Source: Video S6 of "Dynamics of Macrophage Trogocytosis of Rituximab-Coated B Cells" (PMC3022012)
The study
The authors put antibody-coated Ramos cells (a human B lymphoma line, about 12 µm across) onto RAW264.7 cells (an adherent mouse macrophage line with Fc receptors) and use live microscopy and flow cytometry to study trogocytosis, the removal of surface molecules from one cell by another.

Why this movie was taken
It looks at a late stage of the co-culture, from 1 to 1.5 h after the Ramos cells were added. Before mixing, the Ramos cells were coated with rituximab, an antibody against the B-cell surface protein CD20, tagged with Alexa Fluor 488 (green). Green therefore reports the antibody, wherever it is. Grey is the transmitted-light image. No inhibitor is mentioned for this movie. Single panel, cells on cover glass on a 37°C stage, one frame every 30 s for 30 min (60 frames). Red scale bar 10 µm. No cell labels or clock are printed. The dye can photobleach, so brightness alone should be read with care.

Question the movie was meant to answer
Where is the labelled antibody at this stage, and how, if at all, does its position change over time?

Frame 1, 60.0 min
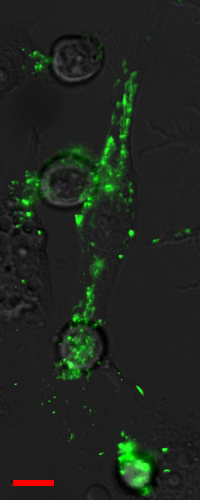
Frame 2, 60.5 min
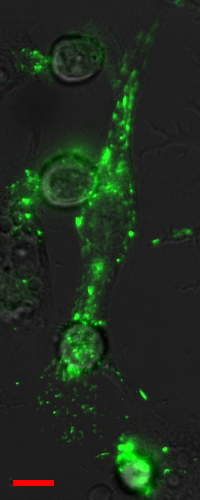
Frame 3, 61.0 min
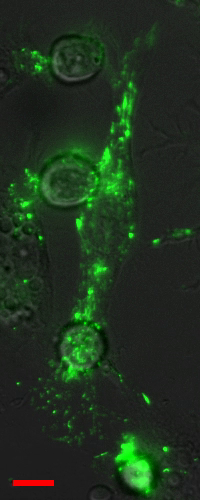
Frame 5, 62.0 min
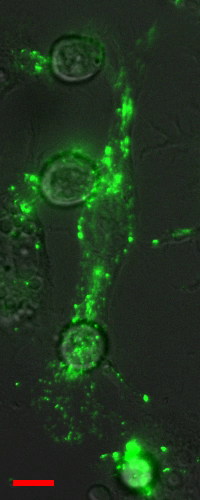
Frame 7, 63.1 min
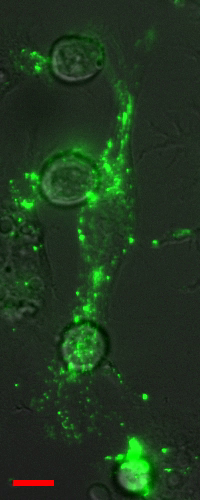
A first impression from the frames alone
Antibody packets overtake the macrophage nucleus and collect next to a second B cell. Seen: the margin spot and the broad patch beyond the nucleus each move about 11 µm toward the lower B cell, while the nucleus moves only about 3.5-4 µm the same way. The label therefore advances relative to the cell body. Known: cross-linked surface receptors usually flow rearward in a crawling cell, and internalised cargo usually gathers beside the nucleus. Neither readily predicts label that passes the nucleus and parks beside another target. Inference: receptor-bound membrane may be drawn toward a second synapse-like contact, or the nucleus may lag behind a contracting cell body. The cause is unproven.

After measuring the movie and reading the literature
Antibody cluster drifts away from macrophage nucleus
In one stretched macrophage, a bright cluster of antibody taken from B cells starts beside the nucleus and drifts about 10 micrometres away from it in half an hour, ending near another attached B cell, though neither the cause nor any attraction by that B cell was tested.

The tests that would give a cause (centrosome label, nocodazole, surface quenching, a macrophage without a second target) cannot be run on this movie. What follows is one patch in one macrophage; five other movies offered no fair repeat.

At this late stage antibody is spread through an elongated macrophage touching one B cell above its nucleus and another at its lower end. A compact patch below the nucleus advances about 13 µm in 30 min, while the nucleus moves about 3 µm and the lower B cell 3.5 µm; fixed objects move at most 0.9 µm. The patch gains about 10 µm on the nucleus, and its gap to the B cell shrinks from 14 to 4.5 µm. On the left margin a spot runs 14 µm in 13 min and passes the nucleus; a later right spot also crosses the nuclear edge. Drift, whole-cell motion and bleaching do not account for this.

Two parts of the first reading fail. The patch never overtakes the nucleus, since it starts about 3 µm beyond it. And label does not accumulate: the patch keeps 2-3% of it, label under the lower B cell stays at 20-24%, and the largest rise is at the upper contact, 20 to 30%, haze included.

My preferred inference, at 45%, is a cluster of endosomes around the microtubule-organising centre that moves ahead of a lagging nucleus. Its compactness, steady share and starting place fit. Several measurements do not: only the left spot closes on the patch, the right spots keep pace with it, and spots ahead of it move away at similar speed. Texture near the patch moved fast in frames 20-40, which may be leaked green or real flow. General axial flow therefore stays a serious rival at 30%. Among five reliable automatic tracks, three went down and two were static. Direction in the lamella is unresolved.

Attraction by the second B cell is untested: it sits at one end of a bipolar cell, so target and polarity are confounded.

The paper already says label streams in a directed manner in this video; Figure 4 is a still of this field. Cargo leaving the nuclear region is known: 82% of 1 µm phagosomes do so (PMC5719076), and leukocytes can carry organelles ahead of the nucleus (PMC12307229). What remains is one measured example of a trogocytosed-antibody cluster separating from the nucleus: a modest new case of a known kind.

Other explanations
(a) The second B cell attracts the cluster, as in synapse polarisation: 15%, may coexist with the hub. For: the gap closes from 14 to 4.5 µm. Against: label under the lower cell does not rise while that at the upper contact does; the target sits at one end of a bipolar cell, so it cannot be separated from cell polarity. The target-free control cannot be run here.
(b) General axial flow of cytoplasm or cortex carrying label, surface or internal: 30%. For: spots ahead of the patch and right-flank spots move at about the patch's speed; texture near the patch moved fast in frames 20-40; spots hug both margins. Against: static spot at the upper contact; texture just below the nucleus kept pace with the nucleus late. Surface versus internal label is untested.
(c) Whole-cell translation, tail retraction or stage drift as the full cause: 7%. Tail label moves down early, but nucleus and lower B cell move only 3-3.5 µm and fixed objects at most 0.9 µm.
(d) Bleaching or hand-off between spots: 3%. The continuous kymograph ridges and 27-frame spot track argue against it for the main features; possible for later margin spots.

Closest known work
Nearest opened: PMC5719076 (parts): in macrophages, 1 µm phagosomes leave again by at least 5 µm after reaching the nucleus in 82% of cases. Same: cargo need not stay by the nucleus. Differs: single beads, no coherent cluster.
PMC3022012 (source; parts): same movie, reports directed streaming; no nucleus or second-target comparison in passages read.
PMC12307229 (parts): dendritic cells and T cells in narrow spaces carry MTOC and most organelles ahead of the nucleus. Differs: cell type, confinement, no target.
PMC13117700 (parts): sequential opsonised microneedles; engulfment and migration share one polarity, reversing toward a second target. Differs: no internal cargo in passages read.
Openings only, not opened: PMC9674339 (centrosome and microglial efferocytosis; possibly the nearest of all), PMC3149597 and PMC4813320.
Left as new: one example of a trogocytosed-antibody cluster separating from the nucleus by about 10 µm, with numbers.

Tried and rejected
Stage drift and whole-cell motion measured and rejected as full cause. Transmitted-light PIV for unlabelled texture: nucleus as positive control, but leaked green contaminates early and middle frames, so it is inconclusive. In the lamella below the lower B cell, automatic linking gave downward motion (0.76 px/frame, 4 tracks) while green PIV gave slight upward motion (-0.25 to -0.57 px/frame, frames 1-20): direction there is unresolved. Linking gave few tracks per bin below the nucleus, so not relied on. Automatic follower failed on the left spot, replaced by a guided gate. Tested gain of label at the lower B cell: none. Left macrophage in the same movie: median 0.11 px/frame, 21 tracks, but differently shaped and near another B cell. S4: occasional puncta away from the contact, origin untraceable. S7: median net 0.6 µm/min, 12% straight tracks, too short for a 10 µm test.

